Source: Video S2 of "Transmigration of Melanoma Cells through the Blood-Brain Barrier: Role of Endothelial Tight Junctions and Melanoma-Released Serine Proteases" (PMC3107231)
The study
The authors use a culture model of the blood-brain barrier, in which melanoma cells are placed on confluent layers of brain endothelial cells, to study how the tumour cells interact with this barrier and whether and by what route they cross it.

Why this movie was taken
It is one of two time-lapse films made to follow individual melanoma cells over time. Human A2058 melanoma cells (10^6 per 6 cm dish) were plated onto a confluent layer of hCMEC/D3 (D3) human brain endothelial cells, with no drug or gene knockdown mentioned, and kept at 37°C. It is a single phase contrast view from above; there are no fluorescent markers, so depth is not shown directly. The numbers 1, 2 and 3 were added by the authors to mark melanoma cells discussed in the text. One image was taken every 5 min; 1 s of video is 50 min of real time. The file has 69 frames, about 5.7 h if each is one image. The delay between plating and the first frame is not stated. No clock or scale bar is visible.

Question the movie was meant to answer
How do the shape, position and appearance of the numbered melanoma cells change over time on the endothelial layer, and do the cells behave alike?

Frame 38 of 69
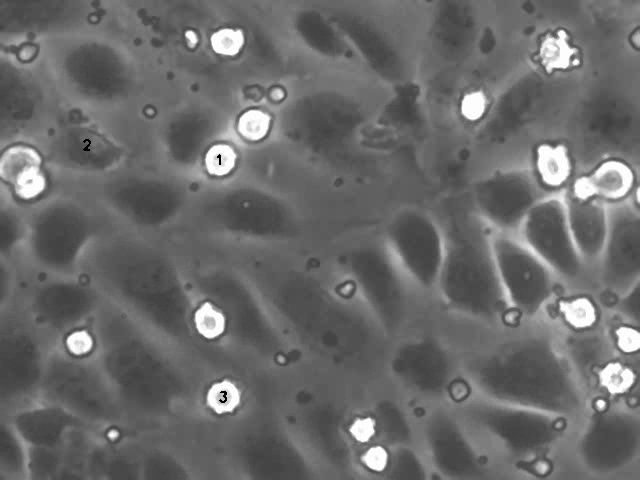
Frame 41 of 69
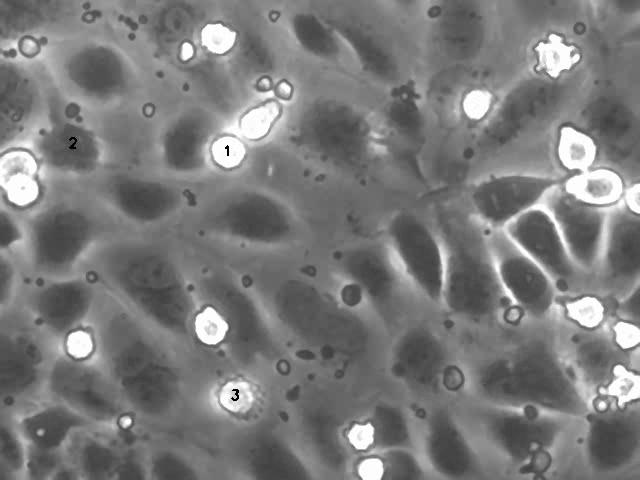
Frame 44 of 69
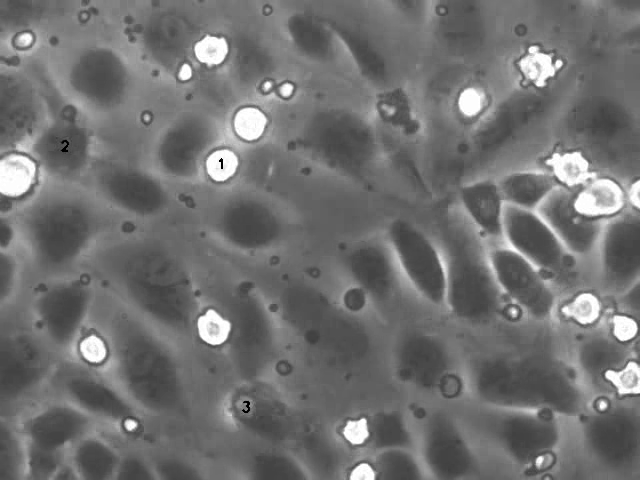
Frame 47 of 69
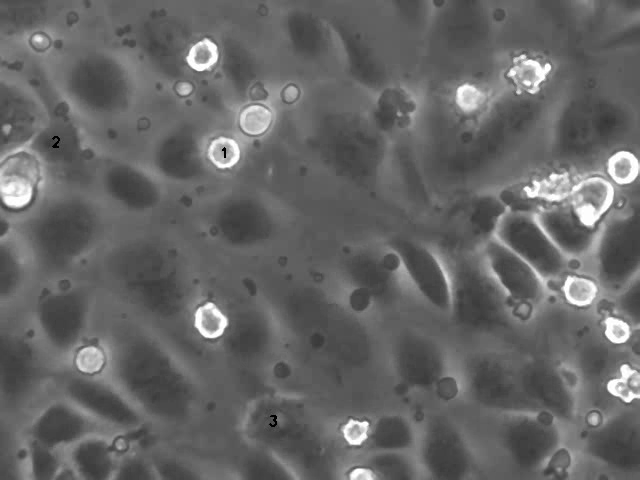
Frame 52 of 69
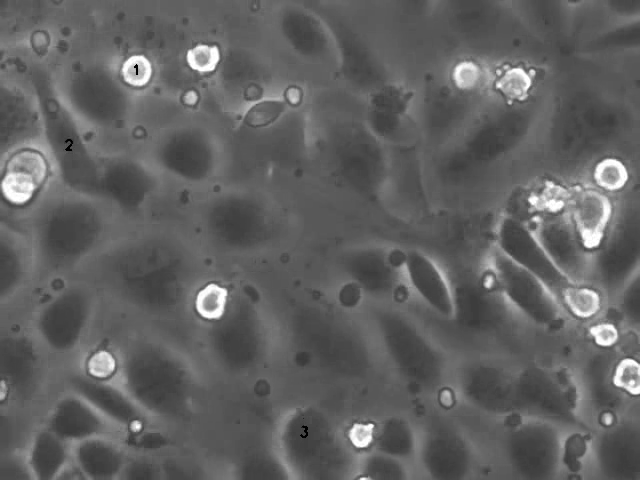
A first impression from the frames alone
A small bright cell or lobe appears to travel halfway round a large pale round cell without leaving it. Seen: the bright body starts on the side of the pale cell facing the spiky melanoma cell (37-41). It sits at the lower edge and sometimes seems to lie inside the outline (45-55), then reaches the opposite side (57-61) and stays attached there to the end. This arc takes about 2 h, and the notes do not describe it. Established: cell-in-cell invasion (entosis) and rotating blebs are known, but rotating blebs usually circle within minutes. Inference: this could be a cell crawling over or partly into a swollen neighbour, a persistent displaced lobe of one cell, or two different bright cells exchanged between frames. A similar pale ring and bright sphere stay paired at the opposite margin for much of the film, so such pairing may recur.

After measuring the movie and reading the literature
Small round cell shifts halfway around a neighbour
In one pair of cells in one film, a small round cell stays against a larger pale one and shifts roughly halfway around it in about two hours, sometimes overlapping its outline; the view from above cannot show whether it ever goes inside, but a loose pair rearranging is the likeliest reading.

First, what is missing: without depth, cell labels or a viability dye, this film cannot decide whether the small cell is on top of, beside or inside the pale one. Directed motion is also not established: a random-sign test gives p=0.053 and 10 of 24 steps go backwards.

The displacement itself is real, as one event. From about frame 37 to 69 a bright body touches or overlaps the pale cell in every frame. Its bearing moves from the left, along the bottom, to the right: 164 degrees net (142-185 for marking error) in a little over two hours, then it stays there.

Earlier frames help. The small cell is a separate round cell in every frame 18-36, and the pale cell enters from the right at about frame 29. A lobe of the pale cell from the start is therefore unlikely. Identity through frames 41-44 rests on continuity, because saturated halos hide the border. The body is also about 12% narrower at the end (23.3 versus 20.5 px, p=0.009), which dimming could explain but which leaves some room for replacement or a bleb.

Three times the centre distance jumps between about 10 and about 28-30 px within one to three frames, and at frames 61-62 the pale cell's rim is seen across the body. Both suit overlap of tipping cells better than firm enclosure. However, at frames 42-49 the distance stays short and the outline is smooth, as partial entry would also give. The frothy neighbour keeps roughly its bearing while the body moves on, so the cluster does not turn as a block.

The control pairs weaken my explanation. Two other close pairs in this film turn little (spans 23 and 19 degrees), though a gap or halo separates them. A left-margin pair overlaps and re-separates with a 77-degree span. In Video S1, cell 2b shifts 127 degrees about 2a in 55 minutes, partly around a flattened cell. So 2 of 5 pairs shift over 90 degrees, and only this one combines the half-turn with overlap.

The paper's text and figures 1, 2, 4, 5 and 6 do not report it. The nearest opened work shows N-cadherin-rich contacts between clustered A2058 cells; entosis with exit is known in other lines. Loose-pair rearrangement is most likely (about 62%), reversible partial entry possible (about 20% as a mechanism; 13% for the full novel version). Interest is low.

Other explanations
(a) Partial, reversible invasion or engulfment, about 20%. For: joint outline and steady short distance f42-49, body within outline at f50 and f55; the left pair closes 30 to 19 px and reopens to 35 px. Against: later rapid flips, rim visible across the body, no vacuole or crescent nucleus resolved. Not testable without depth.
(b) Persistent lobe or bleb of one cell, about 8%. For: tapered neck f65-67, lobulated surface f56-59, smaller width at the end. Against: the separate small cell at f18-36. Would need that cell to merge or be lost at f41-43 and a bleb to replace it.
(c) Exchange of two bodies, about 6%. For: hidden borders at f41-44, width difference. Against: no departing or arriving partner in any frame; the round cell overlapping at f56-58 is visible alongside the body.
(d) Chance overlap without lasting contact, about 4%. Against: closeness for over 2.5 h while the pair moves.

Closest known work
Nearest opened: PMC6433661 (passages): A2058 cells cluster on brain endothelium, N-cadherin enriched at melanoma-melanoma borders. Same cells and setting; no repositioning of one cell around another in the passages read. Left as new: one unlabelled example of about a half-turn with overlap. PMC5624876 (passages): entosis in MCF7/A431; inner cell came out in 4 of 13; differs by full enclosure, cell type and hourly imaging. PMC10453162 (passages): melanoma lines take up heat-killed melanoma cells within 5 h; fixed samples. PMC8534218 (passages): review including escape of inner cells. Not opened, abstract only: PMC5505699, PMC9053814, PMC9337749. Searches for rotating doublets and rotating blebs gave no direct match; that is weak evidence of absence.

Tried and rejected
My earlier statement that such rearrangement is common here is withdrawn: 2 of 5 pairs followed (main pair, S1 2b/2a) shifted over 90 deg; the left pair spanned 77 deg, the bottom pair 23 and the cell 1 pair 19. Directed orbiting not established (p=0.053, 10 of 24 steps backwards). Threshold segmentation failed because halos merge, so centres are hand-marked by one unblinded reader. Rigid rotation of the whole cluster rejected. Drift or splice as the cause rejected.

